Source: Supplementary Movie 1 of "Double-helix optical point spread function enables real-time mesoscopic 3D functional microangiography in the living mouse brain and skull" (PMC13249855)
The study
The authors build a fluorescence microscope whose phase mask turns each light spot into two lobes that rotate with depth, so that each camera image also gives depth. They use it to image blood vessels in living mice.

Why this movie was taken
It follows a fluorescent dye, Cy5.5, injected into the tail vein of an isoflurane-anaesthetised C57BL/6J mouse. The scalp was removed but the skull left intact, so vessels of both the skull and the brain can be in view. Imaging is from above, by scanning a grid of laser spots, at about 3 volumes per second. The single panel is a reconstructed map, not a raw image: signal marks where dye was detected, and colour most likely codes depth (no colour key is visible in the frames supplied, so which colours are deeper is unsure). The printed clock runs from 0 to 8 s over 25 frames; whether 0 is the moment of injection is not stated. Scale bar 500 µm.

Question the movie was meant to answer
When does the dye appear in vessels at different positions and depths across the field, and how does the pattern of filling change with time?

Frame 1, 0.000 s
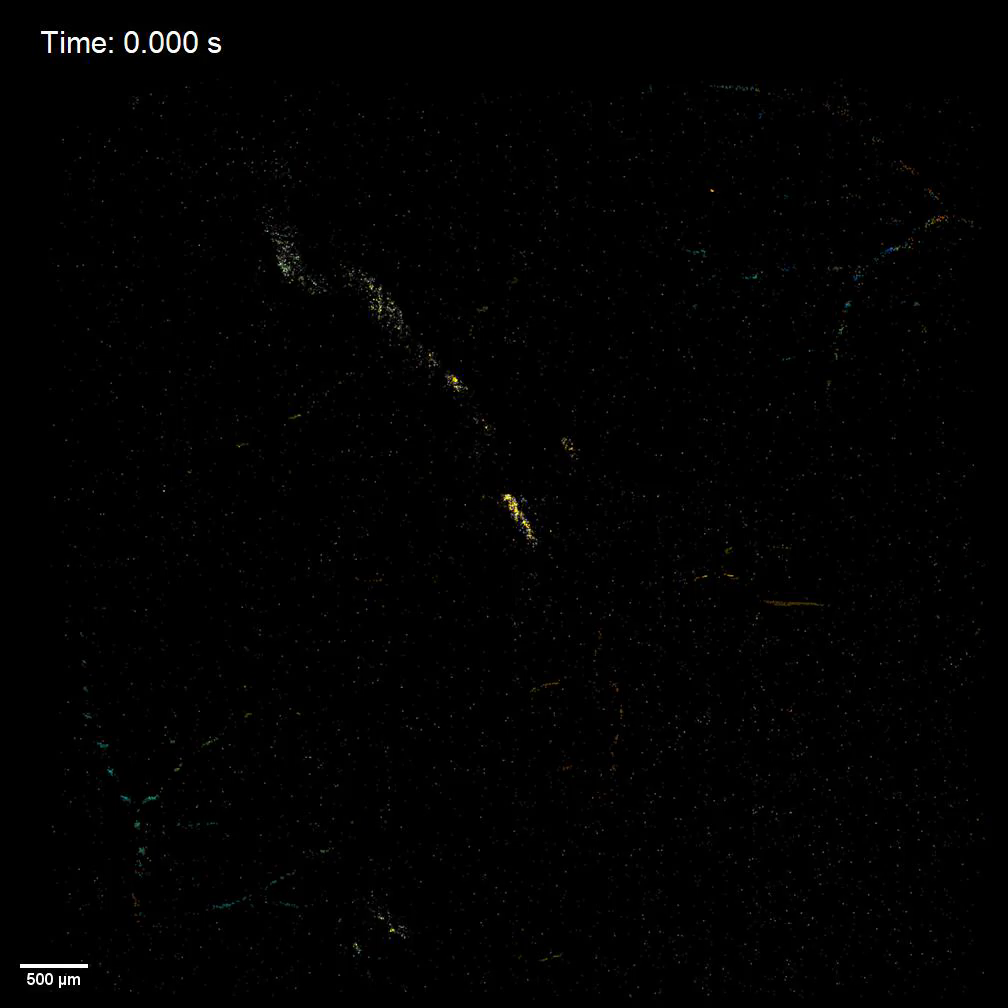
The system is the layered circulation of the mouse head seen from above: skull marrow and dural vessels overlie the pial vessels, which supply the cortex and drain it. A tail-vein bolus passes through the right heart, lungs and left heart before reaching the head. In the brain, dye normally passes from arteries through capillaries to veins and dural sinuses within a second or a few. Skull vessels have partly separate supply and drainage, so their timing may differ. Isoflurane dilates cerebral vessels, which tends to raise flow. Cy5.5 marks plasma, so the experiment is testing the order in which vessels fill.

At clock zero little of this network carries detectable dye. Short, broken segments appear, including thin branching vessels toward two opposite corners, on either side of a broad, patchy diagonal tract. If that tract follows the midline, the branches could be middle cerebral artery branches of the two hemispheres, catching the leading edge of the bolus. The tract, roughly 200 µm wide in places, could be the superior sagittal sinus. Signal in a draining sinus this early would suggest residual dye, bone or suture background, or a bolus already under way; one frame cannot decide. The scattered specks across the field are probably false detections, not capillaries.

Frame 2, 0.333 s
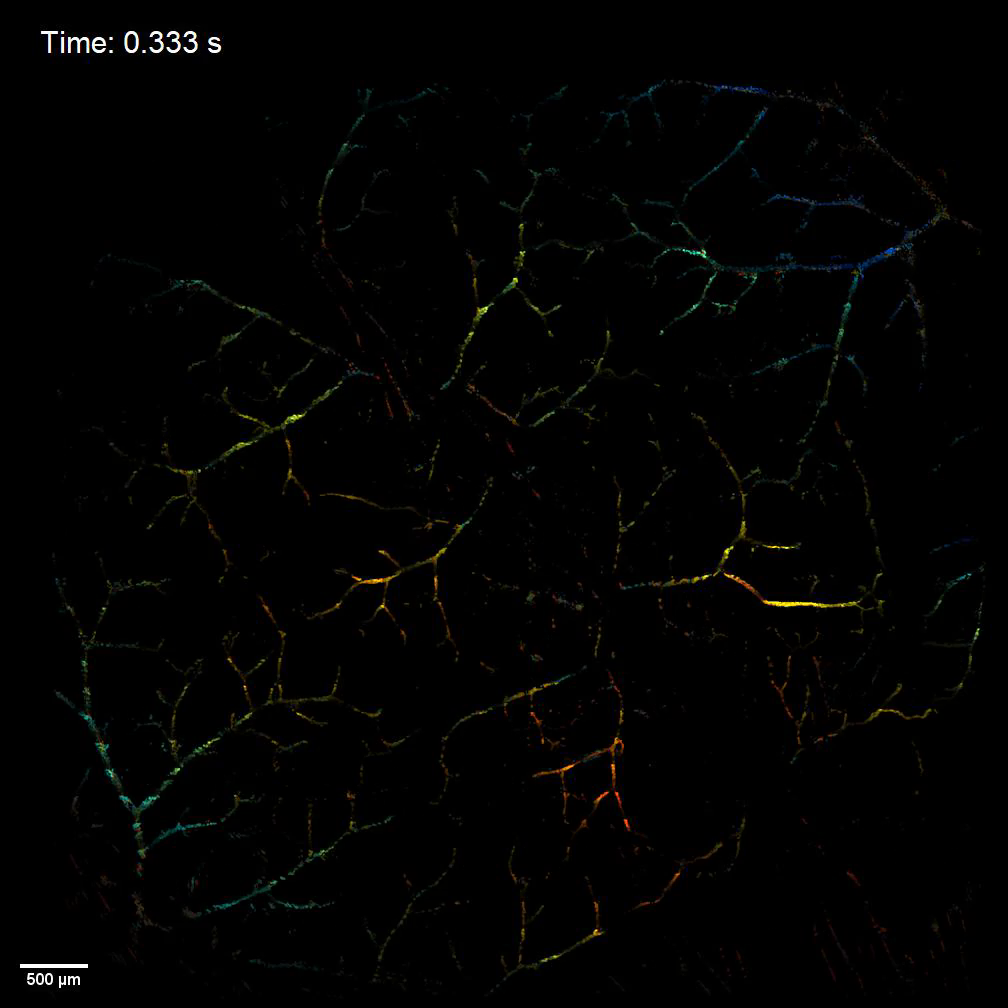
The bolus has reached the arterial side of the cortex: within one volume, the scattered segments became branching trees across both hemispheres, though still dim, so filling has only begun. Stout trunks at the two lateral corners fork toward the midline, as middle cerebral artery branches do. A second set starts beside the midline and fans outward, probably anterior cerebral artery branches emerging from the fissure between the hemispheres. If the depth colours follow the curve of the head, most of these branches are deeper at their medial ends, which fits. Here and there, thin links run between the two sets, possible collateral anastomoses. Many side branches stop short, perhaps where arterioles dive into cortex or at the detection limit.

No wide midline vessel has filled, so venous drainage has not visibly begun. The earlier tract has dropped out together with most of the scattered specks, so detection probably became stricter and its loss alone says little. It did not brighten with the arteries, however, as bolus filling a sinus should, so residual dye or background is more likely. Sparse streaks along the midline and at one edge, apparently shallower, may be dural, skull or muscle vessels.

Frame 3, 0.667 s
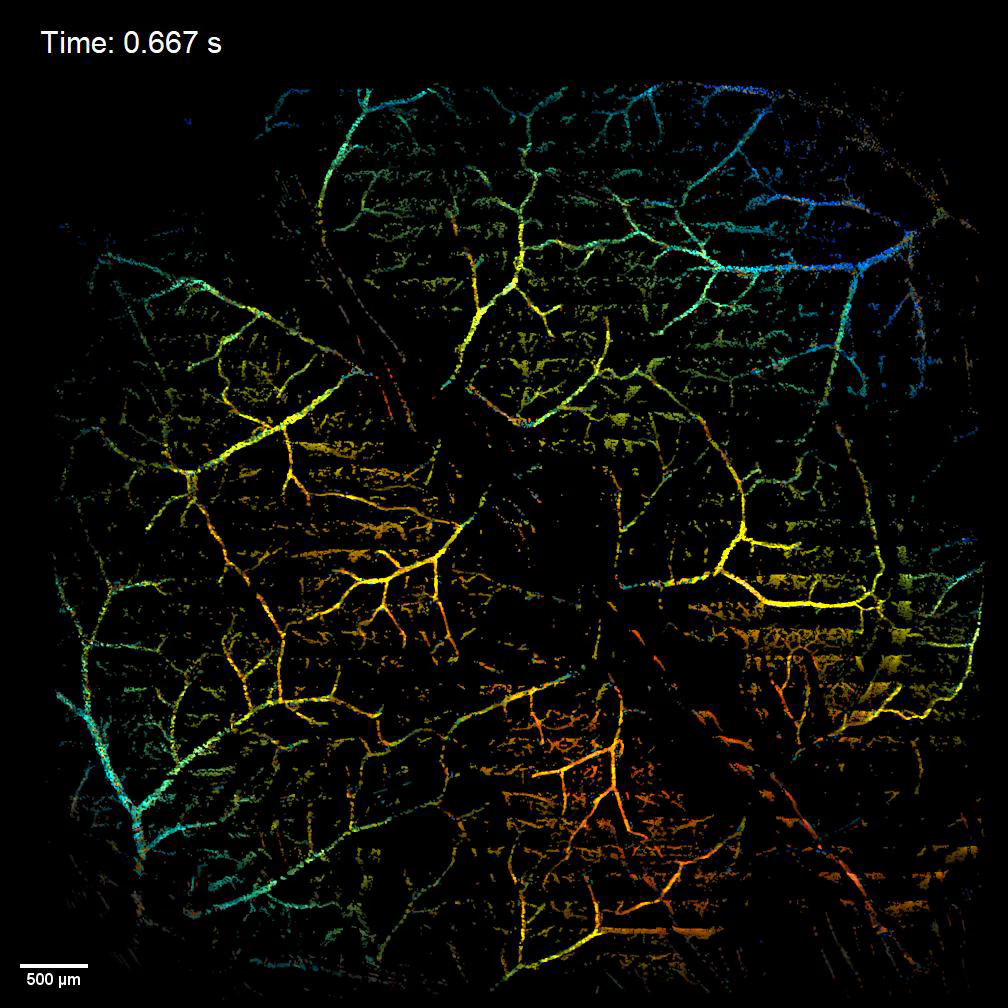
Dye is now passing from the pial arteries into the cortical microcirculation and probably into the first veins. The arterial trees keep their layout but brighten and become more continuous, so plasma dye is still rising. Between them, across both hemispheres, fragments now appear, and in one lateral patch they join into a small-meshed network, as capillaries would. Other fragments are broader and stack in line through the posterior lateral cortex, or extend as thick stubs, like pieces of wide pial veins. All the fragments fall in rows about 200 µm apart, probably the spacing of the laser-spot scan: positions visited late in each volume would catch dye that had not arrived when the early ones were visited. Tissue filling would then have begun within this third of a second.

Several side branches that stopped short now extend further, so some of those endings reflected the detection limit rather than diving arterioles.

Links between the presumed middle and anterior cerebral trees are now continuous in both hemispheres, supporting pial collaterals, though not showing which way blood flows through them.

Along the midline, a narrow, broken vessel and oblique streaks have strengthened where only specks lay before. They could be the first venous streams entering the sagittal sinus, or a meningeal artery. The broad midline and other vessel-free gaps remain mostly dark, so venous filling has only begun.

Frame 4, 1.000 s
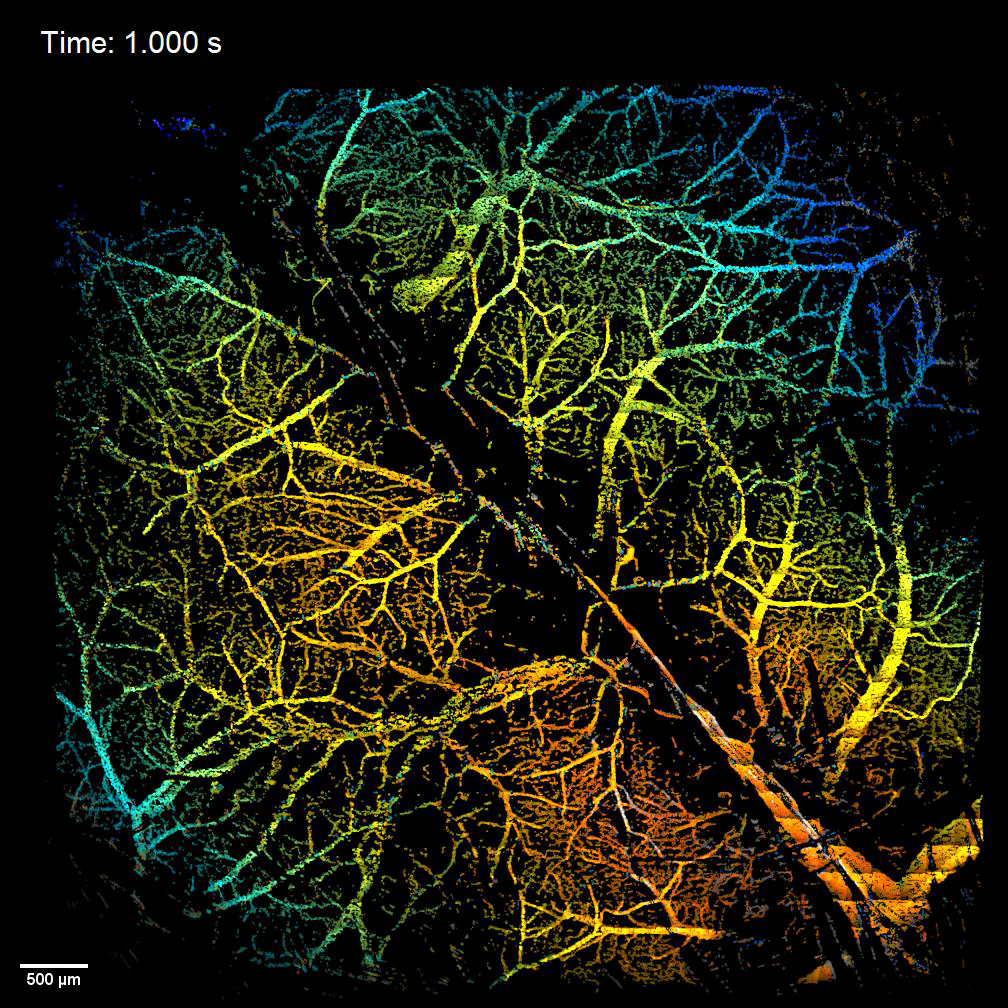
Dye has now crossed the cortical capillaries and runs along the veins. In one interval, wide vessels fill along most of their length between the still-bright arterial trees. Finer tributaries converge on them, and some cross arteries, as pial veins do. Arteries passed half of their peak brightness at about 0.5 s and the main veins at about 0.8 to 0.9 s, so the artery-to-vein delay is roughly 0.3 to 0.4 s, hardly more than one volume. Fine signal also spreads more evenly over the cortex away from the midline, consistent with dye in the microcirculation there, while tissue beside mid-sinus stays largely dark.

Along the midline, the superior sagittal sinus is filling, narrow at one end and broadening toward a junction with what is probably a transverse sinus, so that end is likely posterior. Stepped bright and dim bands across it suggest that its dye was rising while this volume was being scanned. The sinus probably gathers flow as veins join it, though its direction of filling is not resolved. Thin dye strands in the narrow part, and parallel strands in one broad vein, may be laminar streams of labelled and still-unlabelled blood.

A thin bright line follows the sinus; the earlier midline streaks could be this line, either a venous stream or an overlying meningeal vessel.

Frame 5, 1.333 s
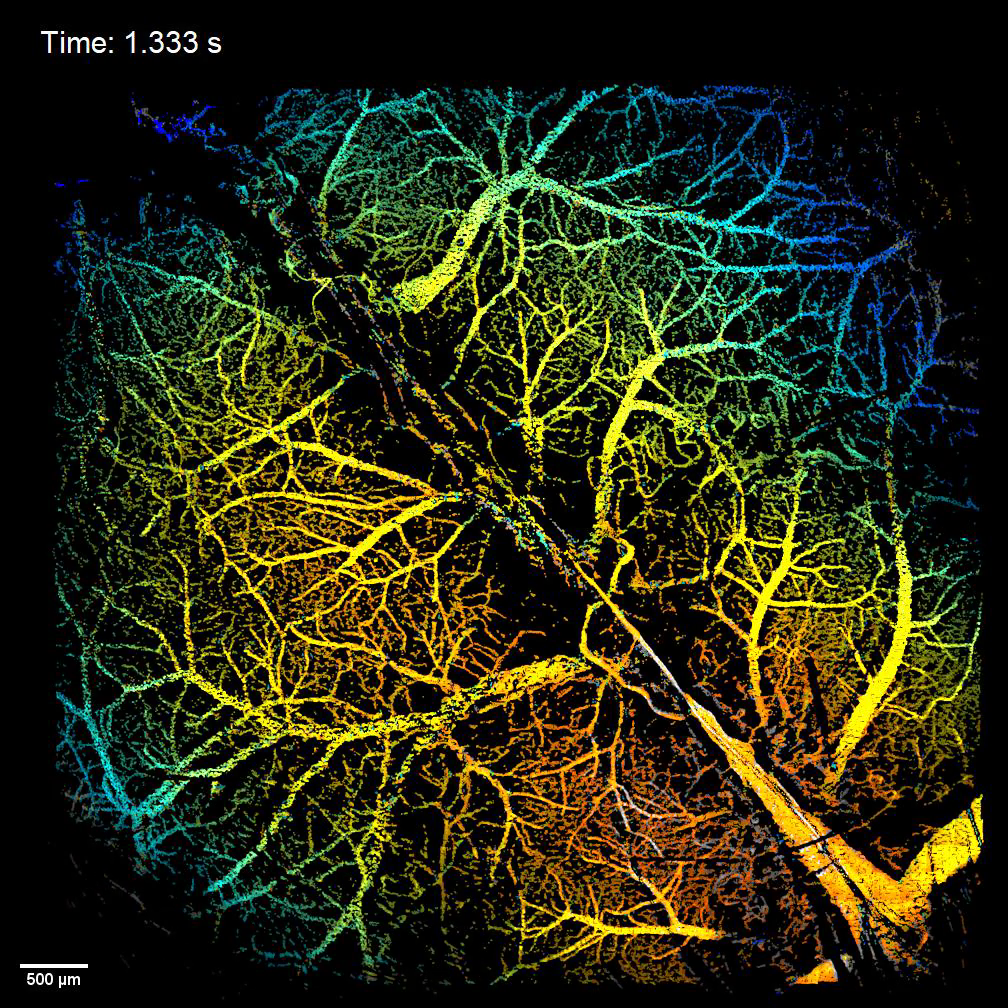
The bolus is moving from the arterial to the venous side: veins and sinus are filling more completely while the arteries nearest the inflow begin to clear. The presumed middle cerebral trunks at both lateral corners dim by about 7 to 15%, whereas the anterior cerebral branches hold steady and the links between the two sets are still at or near their brightest. Clearing thus starts upstream and has not yet reached the links, as expected when the tail of a bolus follows its front through the tree. Because other vessels brighten at the same time, simple dimming of the whole display does not explain it.

The posterior sagittal sinus and its transverse branch now fill almost evenly, and the broad vein that carried parallel strands is more continuous, as expected when labelled blood from more tributaries replaces the unlabelled streams. Near mid-sinus, winding vessels from both hemispheres now reach the midline, probably bridging veins delivering dye into the sinus.

The anterior midline lags, with several separate strands rather than one filled channel. Thin, tortuous vessels newly visible around it may be dural or skull vessels filling later.

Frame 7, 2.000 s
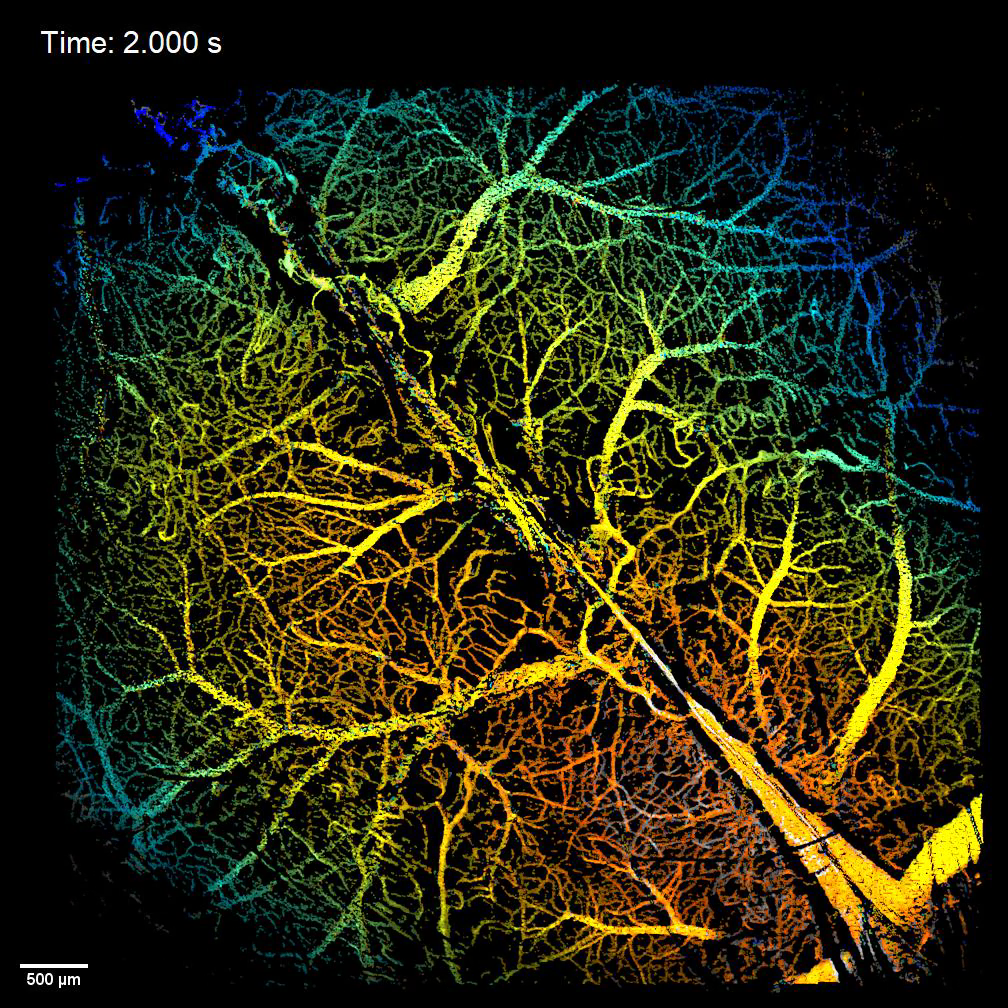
The bolus is now mainly in capillaries and veins, and slower drainage routes are joining in. The presumed middle cerebral trunks fade further and the links toward the midline have now dimmed too, while the main veins persist, supporting the arterial identity given to those trees. Fine vessels join into a meshwork over both hemispheres, including cortex beside mid-sinus that was still dark at 1.333 s, although weaker arterial signal may also make fine vessels easier to detect.

Late veins show that transit differs between territories. One arcs across a hemisphere, appearing first as a short segment and then as a continuous vessel; it is broader laterally, so it may drain away from the sagittal sinus. Another, in the opposite hemisphere, fills toward the edge of the field.

Anterior to mid-sinus, the strands thicken and partly merge, and tortuous vessels farther forward strengthen, probably late-filling venous or dural tributaries.

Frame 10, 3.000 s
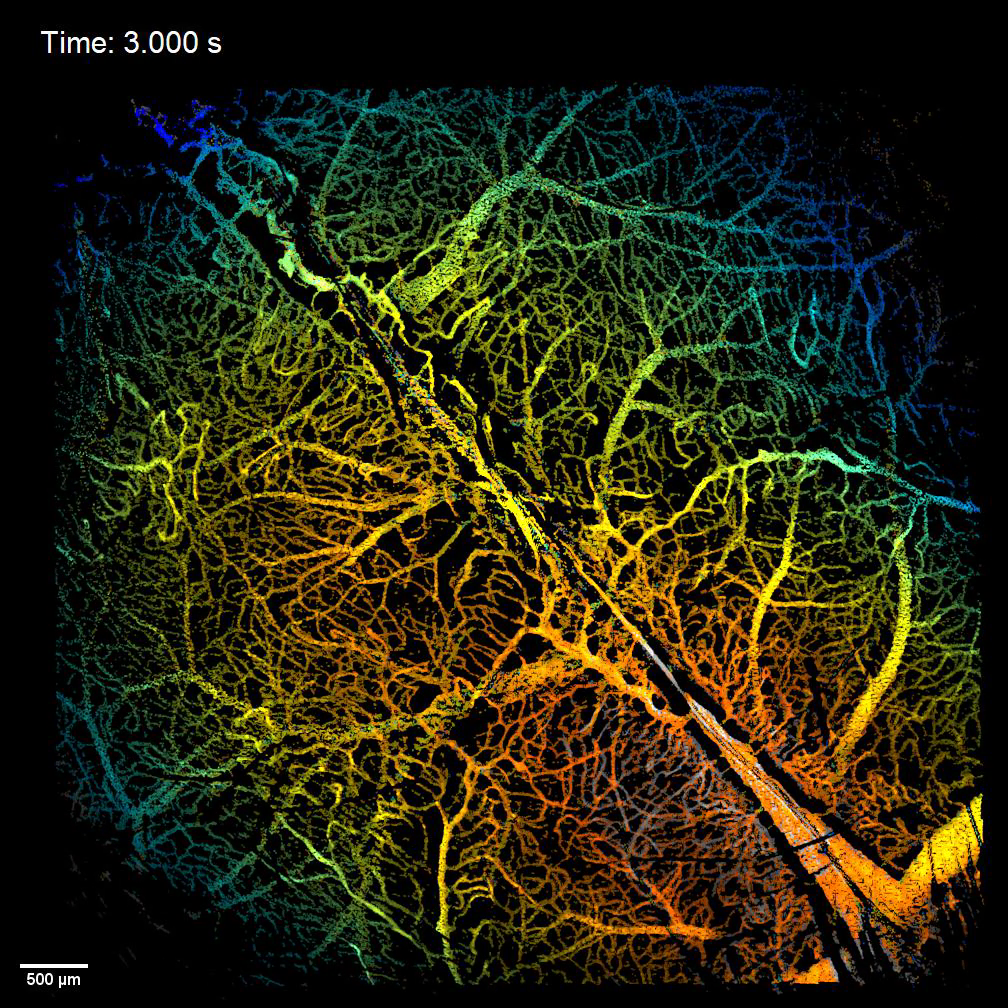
The cerebral bolus is now washing out of the pial veins while a slower circulation, probably in skull marrow and dura, continues to fill. Several veins that filled by 1.333 s dim steadily and become grainy in both hemispheres, while the posterior sinus stays filled but less intense. Their blood is therefore probably being replaced by blood carrying less dye.

Around mid-sinus, irregular, looping vessels thicken and join into trunks at the midline. Similar winding vessels strengthen in separate lateral patches. Their late filling and broad loops suit marrow sinusoids and their collecting veins better than straighter cortical branches, though overlying dural vessels remain possible. The arcing vessel also stays strong and gains branches toward this midline network, so it may be a skull or dural vein, rather than the late cortical vein implied at 2.000 s.

The fine meshwork evens out further, but some of it, especially beside the sinus, may be skull microcirculation; display scaling could also make it easier to see as large veins dim.

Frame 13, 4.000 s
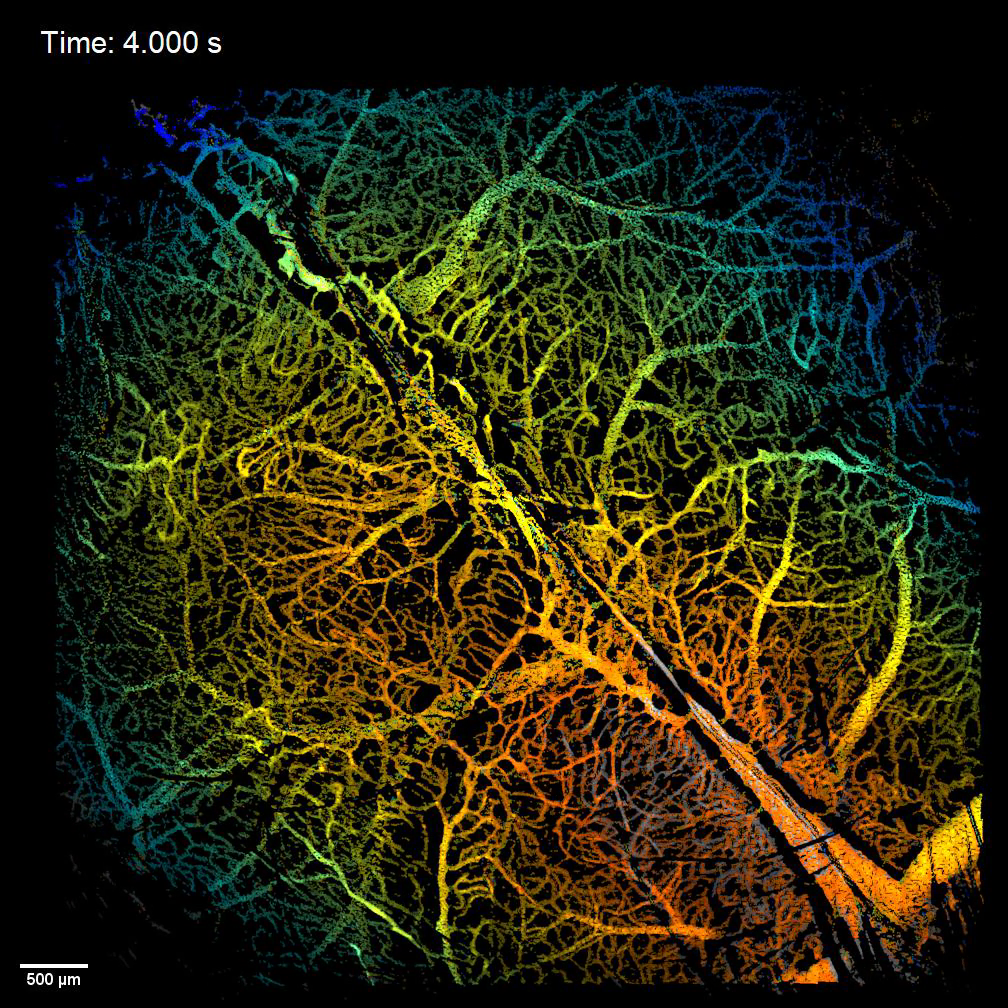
The fast first pass through the brain is over, and a weak second arrival of dye now probably follows it. Arteries reached their dimmest at about 3 s and then brighten by about 5%; veins keep fading until about 3.7 s and then turn up by about 2%. Both steps occur in all four quadrants of the field, and arteries lead veins as in the first pass, so a change of display scale does not explain them. Recirculation of the bolus, blurred by the heart and lungs, is the likely cause; in mice given another dye, later peaks after the first pass were also put down to systemic recirculation (PMC3485229). The change is too small to redraw the arterial trees by eye. Otherwise the pattern changes far less than before 2 s: pial veins stay grainy and the posterior sinus remains filled.

The slower network continues to evolve, but not in step. Beside mid-sinus, the winding vessels and their trunks stay strong while finer branches between them become more continuous. The looping vessels in one lateral patch become weaker and more broken, whereas another loop fills between them and the midline, and a thin vessel nearer the posterior edge of that hemisphere strengthens by about a third. Local skull or dural territories therefore probably have different transit times.

